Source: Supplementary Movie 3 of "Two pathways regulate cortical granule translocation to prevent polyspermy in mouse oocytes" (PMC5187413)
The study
The authors film cortical granules, vesicles whose release after fertilization hardens the zona pellucida, in live mouse oocytes during meiotic maturation, and test which cytoskeletal structures and motors affect their behaviour.

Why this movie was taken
It is the actin-disruption condition, an oocyte treated with cytochalasin D (5 µg/ml), which depolymerizes actin; DMSO-treated oocytes were the controls. There is one greyscale panel. The signal is taken to be fluorescent Rab27a (GFP-Rab27a in the paper's live imaging), used as a cortical granule marker; the caption does not name it. Each frame should be a maximum projection of three confocal sections, 0.65 µm each. There are 176 frames; the printed clock (hh:mm) runs from -02:05 to 12:30, about 5 min per frame. Time zero is probably nuclear envelope breakdown, the reference point in the paper, but the caption does not say so. No scale bar is visible.

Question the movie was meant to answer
When actin is depolymerized, how do the number and distribution of cortical granules in the oocyte centre and at the cortex behave over meiotic maturation?

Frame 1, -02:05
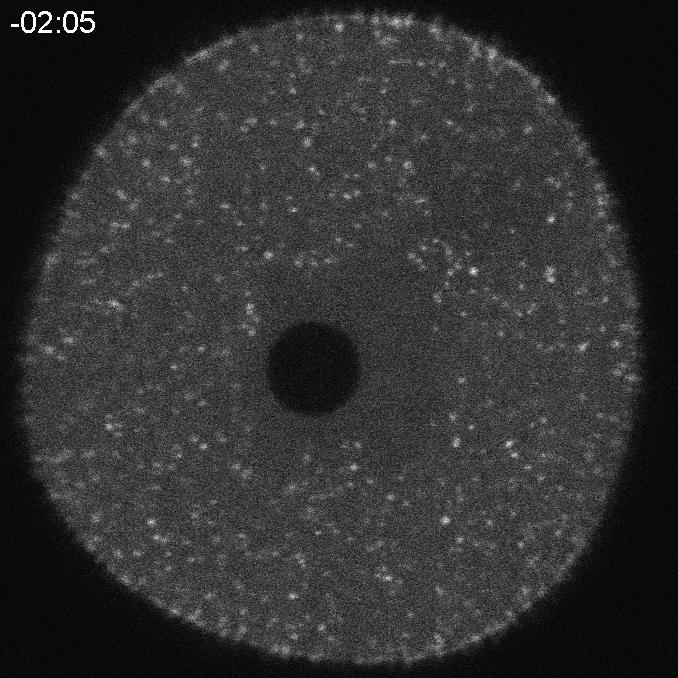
This is a fully grown mouse oocyte still in prophase I arrest, with its nucleus (germinal vesicle) apparently intact. The granule-free zone in the middle, about a third of the cell's width, is probably that nucleus, and the dark disc within it the large compact nucleolus, which excludes the fluorescent protein. Diffuse signal elsewhere is probably Rab27a not bound to vesicles.

Rab27a is a small GTPase on the cortical granule membrane, so each bright spot should be a granule or a small cluster. Granules are scattered through the cytoplasm, some close around the nucleus, while others already line the plasma membrane as a nearly continuous beaded rim. The store is therefore only partly delivered, and no large granule-free cortical sector is evident in this plane.

In other work, granules reach the cortex over a cytoplasmic actin network, driven by myosin Va and by hitchhiking on Rab11a vesicles, and wait there until fertilization triggers their exocytosis and zona hardening. Cytochalasin D should remove those tracks and weaken the cortical actin. The test is whether interior granules still clear and the rim still fills as meiosis resumes. One frame cannot show motion, and the rim granules may have arrived before the drug acted.

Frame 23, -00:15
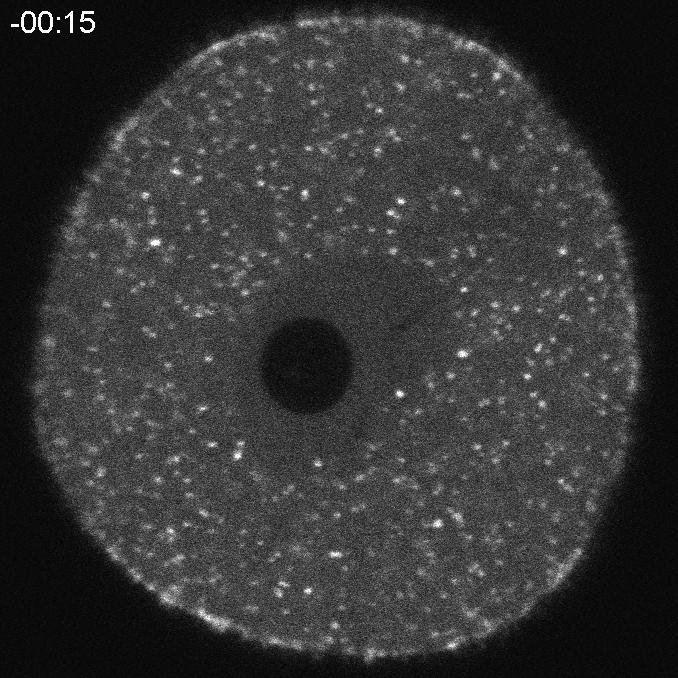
The oocyte is still in late prophase, and nearly two hours in cytochalasin D have not cleared its interior of granules. Rab27a-marked vesicles remain scattered from the nuclear border to the cortex, with no lasting sign of depletion around the nucleus. That fits the loss of actin tracks, but meiosis has barely resumed, so it is not yet a failure of clearance.

Individual granules have gradually become brighter against the cytoplasm. They may be carrying more Rab27a as the expressed protein accumulates, or clumping into unresolved clusters; focus could also contribute. The rim persists but is less even, with bright stretches between weaker ones, perhaps because granules slide together where cortical actin is weakened.

The nucleus still holds its compact nucleolus, and thin dark streaks have appeared in the nucleoplasm over the last half hour or so. These are probably condensing chromosomes excluding the soluble protein, which would fit approaching envelope breakdown and support time zero as that event.

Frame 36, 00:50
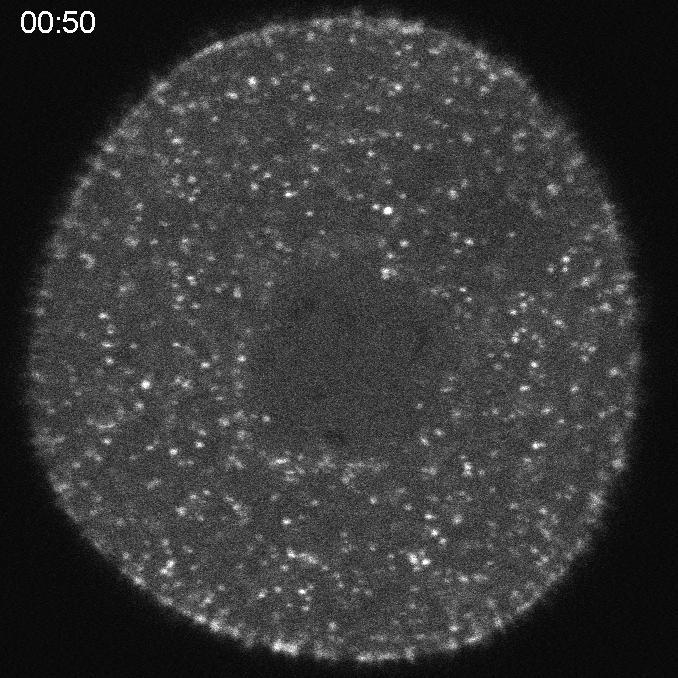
The oocyte has resumed meiosis: its compact nucleolus, intact until 00:10, is clearly smaller at 00:15, a faint irregular remnant at 00:20 and gone by 00:25. It has probably disassembled as the nuclear envelope breaks down, since it does not return. Several thin dark streaks, probably condensed chromosomes, remain in the former nuclear area. This supports time zero as envelope breakdown, to within a few frames, though the envelope itself is unlabelled.

The space left by the nucleus does not simply persist. As the nucleolus goes, the granule-free clearing shrinks from about 12% of the cell's profile to about 4% at 00:25, with granules close around it, then widens again to about 8% by 00:50. Cytoplasm may briefly crowd in after breakdown and then be pushed back as an early microtubule array or packed membranes grow around the chromosomes; a passing focus shift could also do part of this. By 00:40 granules line parts of the regrown edge in short rows, so something excludes them.

Interior granules show no clear net loss, and the beaded cortical rim has not obviously gained many. Resuming meiosis has therefore not triggered visible clearance within 50 minutes, consistent with lost actin tracks but still too early to settle.

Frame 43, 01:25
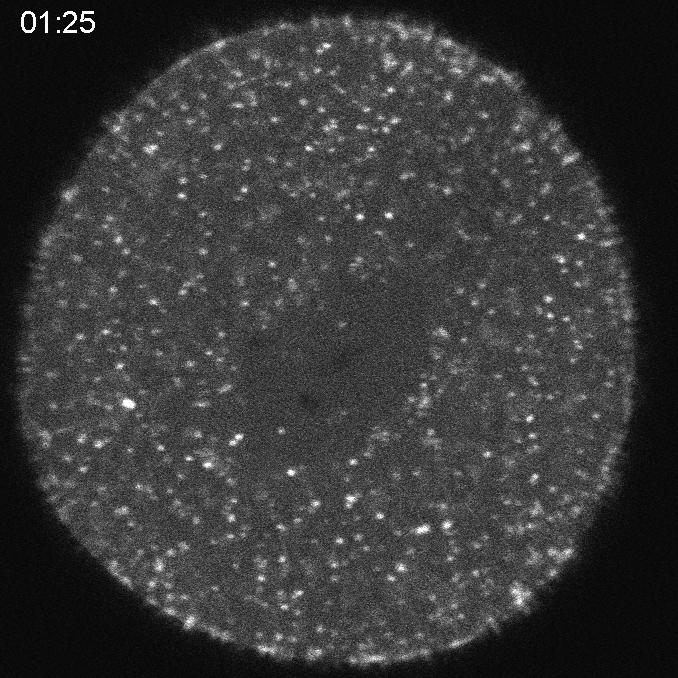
The oocyte is reshaping the organelle-excluding region left by its nucleus from a rounded space into an oblong one. The granule rows along its border loosen from about 01:05, and between 01:10 and 01:25 the clearing becomes angular and then about twice as long as wide. It keeps roughly the same area, and the few granules inside do not build up, so cytoplasm is not filling it in. Microtubules are probably elongating around the chromosomes and pushing organelles aside, with associated membranes. Other mouse oocytes become bipolar only about 3.6 hours after envelope breakdown on average (PMC8077531), so an oblong outline this early need not mean a finished bipolar spindle. The dark bodies, probably chromosomes, are scattered, one or two inside and others at the border.

The granules are not visibly leaving for the cortex. They remain dense throughout the interior, and the beaded rim has not clearly filled. One very bright granule or cluster shifted about 4% of the cell's diameter in 35 minutes, about a quarter of it movement of the whole oocyte. This fits weak long-range transport without actin, although dimmer granules cannot be followed at five-minute intervals.

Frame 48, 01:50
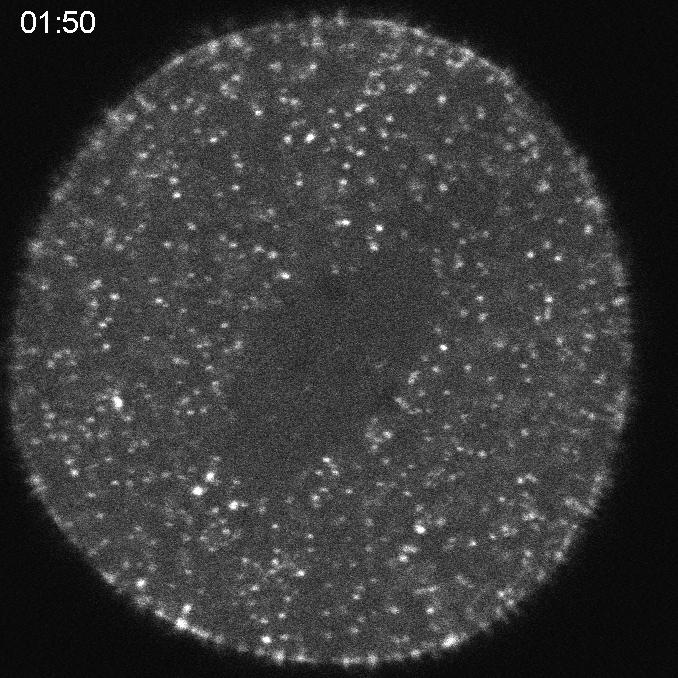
The oocyte is keeping an organelle-excluding domain where its nucleus was. The domain is now a little over twice as long as wide, and granules line its flanks in intermittent rows, most clearly at 01:30 and 01:45, without accumulating inside. Microtubules are probably assembling an early spindle array there, with associated ER or other membranes keeping vesicles out, though neither is labelled.

The dark bodies, probably chromosomes, are split between the interior of the domain and its border, especially along one flank. In other mouse oocytes, chromosomes move to the surface of the microtubule mass before aligning, which would fit.

Granules remain abundant throughout the interior, with no obvious gain at the cortical rim. The brightest granule or cluster stays almost in place relative to the cell, continuing to fit weak directed transport without actin.

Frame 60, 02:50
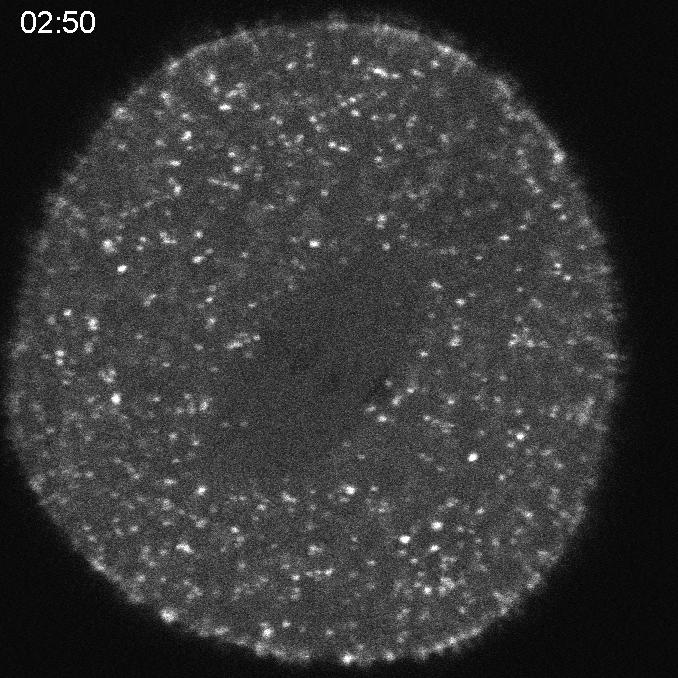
The oocyte is maintaining the organelle-excluding domain where its nucleus was, and its chromosomes are starting to gather at the middle of it, as expected if an early spindle array has stabilised there. The domain stays oblong and central, its long axis barely turning. Dark bodies, probably chromosomes, lie on opposite flanks around 02:10–02:20; by 02:40–02:50 about four form a loose row across the middle, roughly perpendicular to the long axis. This is an incomplete gathering rather than a proven metaphase plate. The domain has not moved toward the cortex; in other mouse oocytes spindle migration needs actin, but it is too early to call failure.

Granules collect in rows along its flanks, most densely at 02:05–02:20, but the rows thin and re-form without invading it. They are therefore probably held loosely at a boundary, perhaps of membranes or microtubules, with focus changes adding to the turnover.

Nearly three hours after probable envelope breakdown, the interior remains granule-rich and the rim only slightly brighter relative to the cytoplasm. In the study's control oocyte, by this clock time interior spot density has fallen by more than half and the rim has brightened about 1.5-fold. The contrast strongly suggests that clearance stalls without actin. The rim looks softer at 02:50, which may be focus rather than granule loss.

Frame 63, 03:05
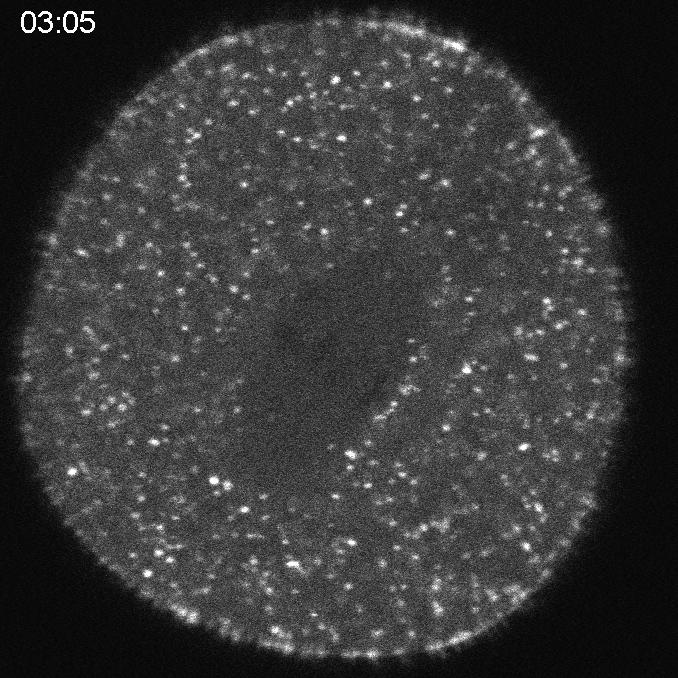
The oocyte still holds its granules in the interior, and the bright ones that can be followed are almost motionless. From 02:55 to 03:05 three conspicuous Rab27a spots, one near the cortex, one beside the central domain and one deeper in the surrounding cytoplasm, keep their relative positions and shift by only about 1–2% of the cell's diameter, mostly because the whole oocyte drifts. More broadly, over a third of the brightest interior spots are found again at the same place after five minutes, beyond what chance would give. In the study's control oocyte at this stage under a tenth are, partly because its remaining spots are dimmer. This suggests weak active transport and weak cytoplasmic stirring without actin, though dim granules may behave differently.

Many spots changed abruptly between 02:50 and 02:55 as the rim sharpened, so that turnover is probably a focus shift, and the softer rim at 02:50 was not granule loss. The rim remains patchy and shows no clear gain.

The central domain keeps its place and orientation, with granules lining mainly one flank at 03:05. At 03:00 three dark bodies, probably chromosomes, sit in a row across its middle with a fourth at the flank, so the loose equatorial gathering persists, though still without a compact plate.

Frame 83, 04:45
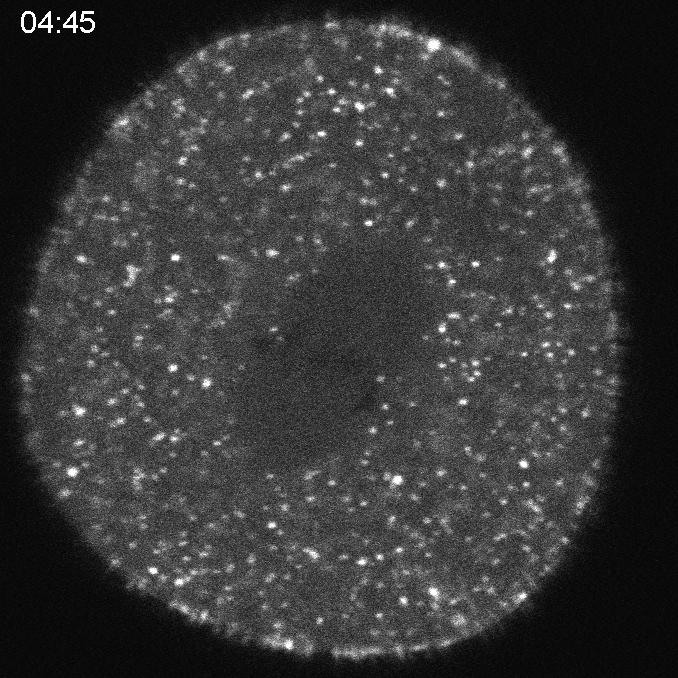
The oocyte loses and then regains its alignment of chromosomes in a spindle that has not left the cell centre. From about 03:25 to 04:15 the dark bodies, still only probably chromosomes, no longer form the loose equatorial row: some lie on both sides of the middle and one sits at a flank. By 04:25–04:45 they form a broken band again, from flank to flank and roughly perpendicular to the long axis. That is what chromosomes shuttling before a metaphase plate forms would look like, though three thin sections cannot show whether all are there, and changes of plane could mimic some of it. The domain keeps its tilt and central position, as expected if spindle migration needs actin. In the study's control oocyte the domain is already close to the cortex at 04:45.

The granules remain abundant between spindle and cortex, with no evident clearance in 100 minutes. The row along one flank, dense at 03:05–03:20, thins to a few spots, without a matching gain at the cortex. One bright granule or cluster just beneath the cortex hardly moves. The rim stays patchy, with one bright clump fixed at the same place on it from about 03:20, probably local clustering rather than general filling.

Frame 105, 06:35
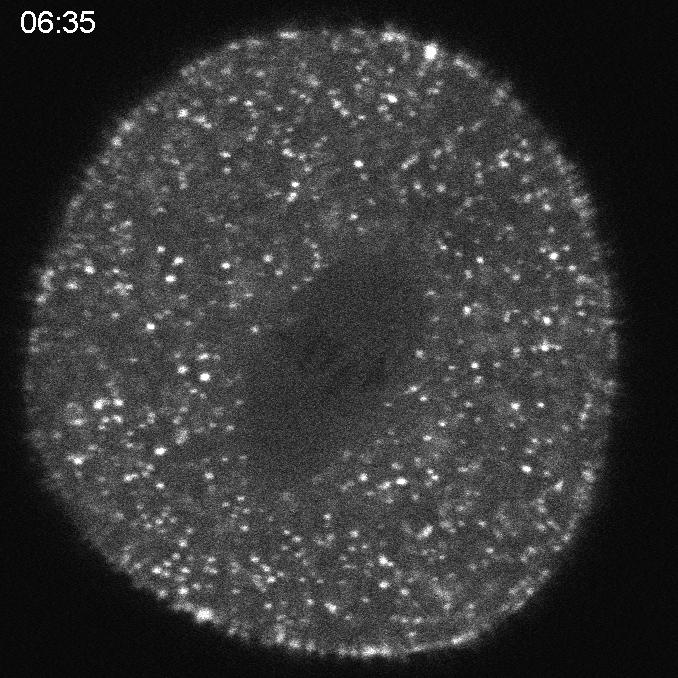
The oocyte has probably settled its chromosomes at the spindle equator, and the spindle still has not moved toward the cortex. From about 05:05 several separate dark bars, probably chromosome pairs, form a band across the granule-free domain, roughly perpendicular to its long axis, and it holds through 06:35, clearest at 06:00–06:15. One body stays at a flank at first and is less separate later. Such persistence strengthens the reading of a forming metaphase plate, although chromosomes outside these thin sections would be missed. Mouse spindle migration depends on actin, so a central spindle more than six hours after probable envelope breakdown increasingly fits blocked migration.

The granules are still dense farther out, and the patchy rim shows no general filling. Along both spindle flanks they thin to roughly 60% of the density elsewhere, and a faint diffuse patch begins to show beside the spindle, probably other membranes packing there. A few bright Rab27a spots gather beside one end of the domain by 05:40, persist there through 06:15 and are only partly dispersed at 06:35. The bright cluster just under the cortex also stays put. Both suggest local jostling rather than outward transport, though fainter granules cannot be tracked.

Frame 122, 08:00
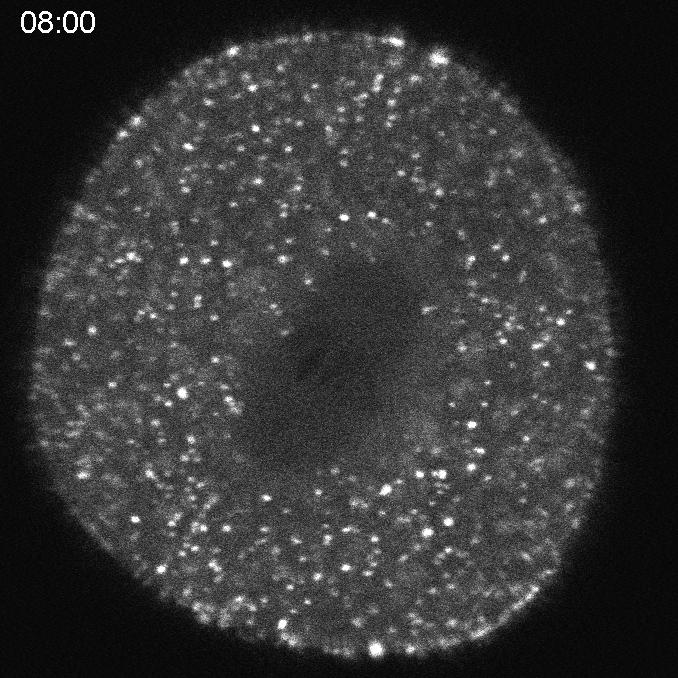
The oocyte probably still has a metaphase I spindle parked near its centre, with no sign of chromosome separation. Dark bars, probably chromosomes, cross the middle of the granule-free domain as a compact band throughout, clearest at 07:45 and still present at 08:00. In the study's control oocyte the domain lies against the cortex by this time, so the unchanged place and tilt here strengthen the case for blocked actin-dependent migration.

The interior still holds abundant Rab27a granules, and the rim remains patchy without general filling. Two bright spots beyond one end of the spindle stay within about 1% of the cell's diameter, one from 06:55 and one from 07:20, until 07:55. Both dim together at 08:00, so the plane has probably shifted rather than the granules left. The subcortical cluster also persists.

Both spindle flanks now have a granule-poor margin, with half the granule density found farther out or less, and a diffuse signal about 3–4% above the surrounding cytoplasm. This is probably a zone of packed membranes, such as ER, that excludes granules over a short distance, not clearance toward the cortex.

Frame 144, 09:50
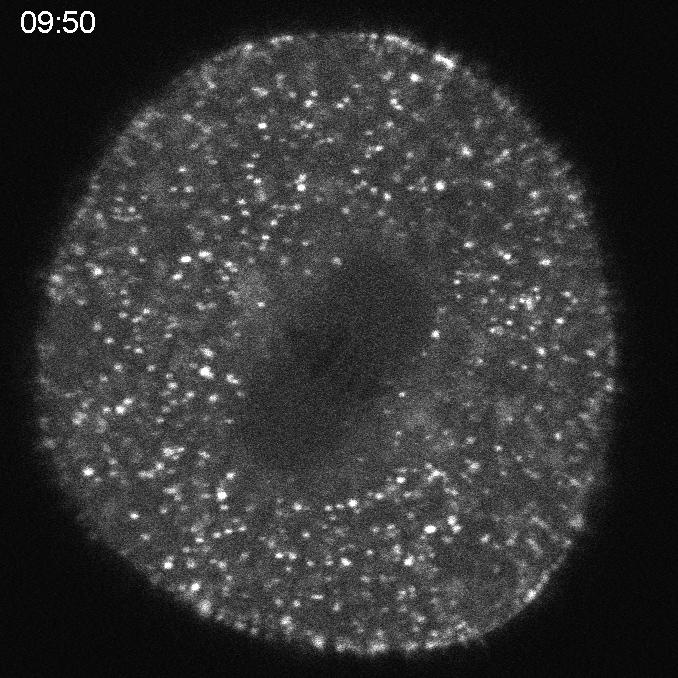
The oocyte still appears to be in metaphase I, with its spindle held near the cell centre almost ten hours after probable envelope breakdown. Dark bars, probably chromosomes, keep a compact band across the middle of the granule-free domain from 08:10 through 09:50; no two separating sets and no polar body are visible. The domain keeps its place and tilt, further supporting blocked actin-dependent migration.

The granules still fill the interior, and the rim remains patchy. The subcortical cluster spreads along the membrane but stays put. Beyond one spindle end, Rab27a spots settle into a curved row, partial at 09:15–09:30 and longer by 09:50. A paler zone separates this row from the spindle, so ER or mitochondria packed around it, both unlabelled, may be holding granules at a distance. This is local rearrangement, not delivery to the cortex.

The diffuse patches on both spindle flanks have strengthened to about 6–9% above the surrounding cytoplasm, with fewer granules in them than elsewhere in most frames, as a growing membrane-rich zone would produce. In the study's movie of an oocyte lacking the actin nucleator formin-2, similar patches flank a central spindle late in the recording, so they may be a feature of a spindle that cannot leave the centre.

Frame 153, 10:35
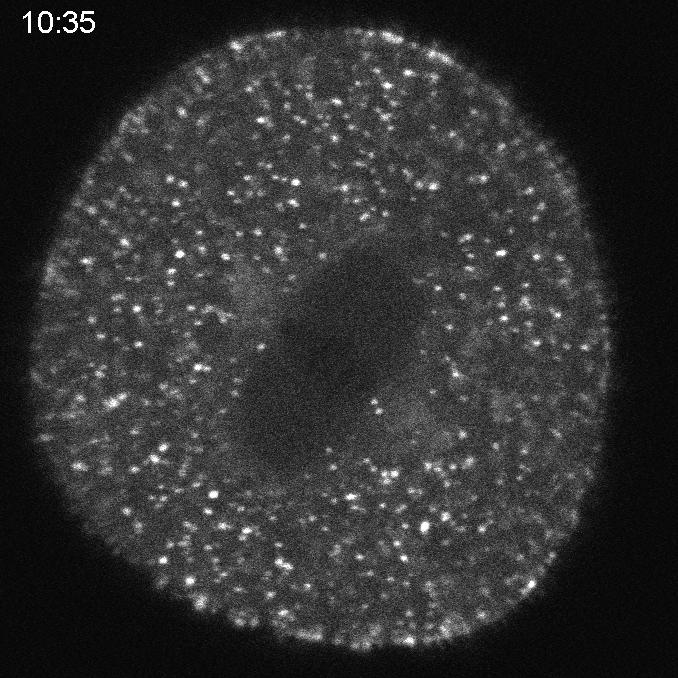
The oocyte still shows no anaphase: its spindle stays central at the same tilt, and dark bars, probably chromosomes, cross its middle throughout, sharper at 09:55–10:05 than later. No separating sets or polar body are visible, though thin sections could miss them. The study's control oocyte pushes out its polar body at about 10:30. Without actin the polar body could not pinch off, but chromosomes could still separate: mouse oocytes depleted of Spire1 and Spire2 lose the cytoplasmic actin network yet enter anaphase on time (PMC3128265). A delay in meiosis I is therefore possible here.

The bright granules remain nearly stationary. One large Rab27a spot beyond the spindle end persists throughout, and several others near the cortex and in the interior shift together by only about 1–2% of the cell's diameter, mostly whole-cell drift. By contrast, the curved row loosens from 10:15 and a few granules appear closer to the spindle, so the barrier I proposed is leaky or temporary; focus may contribute. The interior remains granule-rich and the patchy rim gains nothing clear, again pointing to stalled delivery.

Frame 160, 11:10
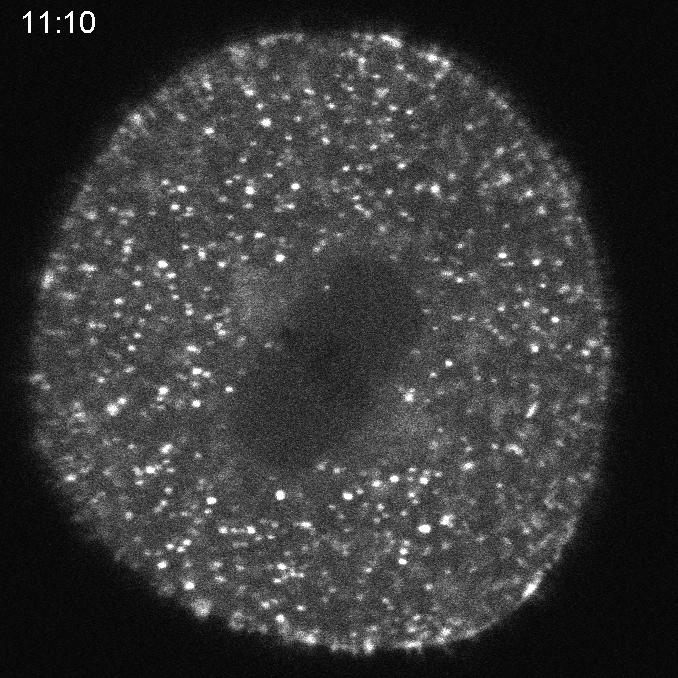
The oocyte still looks arrested or delayed in meiosis I, with its spindle held at the centre more than eleven hours after probable envelope breakdown. The granule-free domain keeps its place and tilt. The dark band of probable chromosomes stays at its middle throughout, though its separate bars are often blurred, with no separating sets or polar body visible. Its outline looks slightly broader at times, but this fluctuates and is probably sectioning rather than spindle remodelling.

Beyond one spindle end, bright Rab27a granules again form a loose row from 10:55, running along the outer edge of the diffuse patch beside the spindle. The loosening I noted before was therefore temporary, which fits a leaky boundary, probably of packed membranes, that granules keep resettling against.

Elsewhere, the large spot beyond the spindle and several bright granules between it and the cortex shift together by under 1% of the cell's diameter. The interior stays full and the rim patchy, so delivery still appears stalled.

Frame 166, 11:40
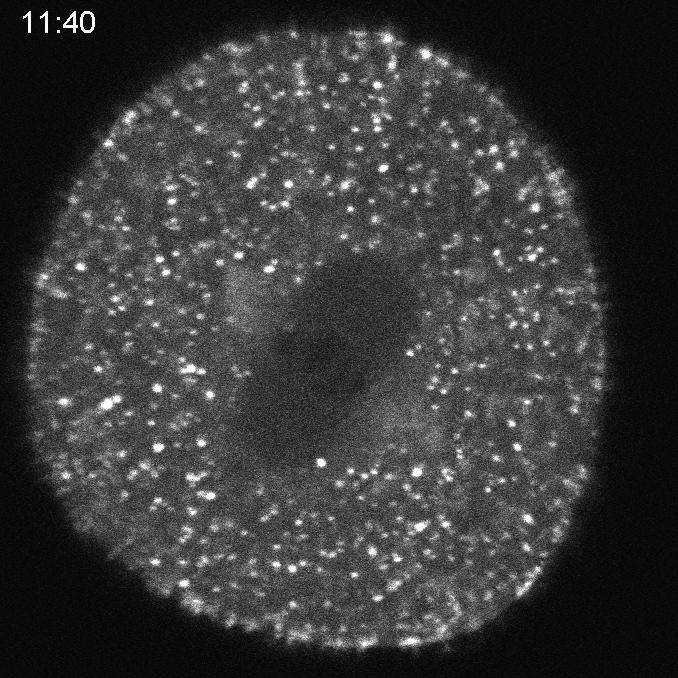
The oocyte still shows no sign of leaving meiosis I, and its granule store remains spread through the cytoplasm. Several short dark bars, probably chromosomes, show again across the middle of the granule-free domain at 11:35–11:40. They have not split into two sets, and the spindle keeps its central place and tilt. This fits a metaphase I delay, though missed chromosomes or poor oocyte health could also contribute.

The large Rab27a spot beyond the spindle end stays put in every frame, drifting by less than 1% of the cell's diameter. Smaller spots around it change from frame to frame, probably by jostling in and out of the thin section. From 11:30 a granule sits right at the spindle's edge, brightest at 11:40, without entering; the loose row behind it persists. Granules can therefore approach the spindle but remain excluded from it. The rim is still patchy, with no net gain, so delivery remains stalled.

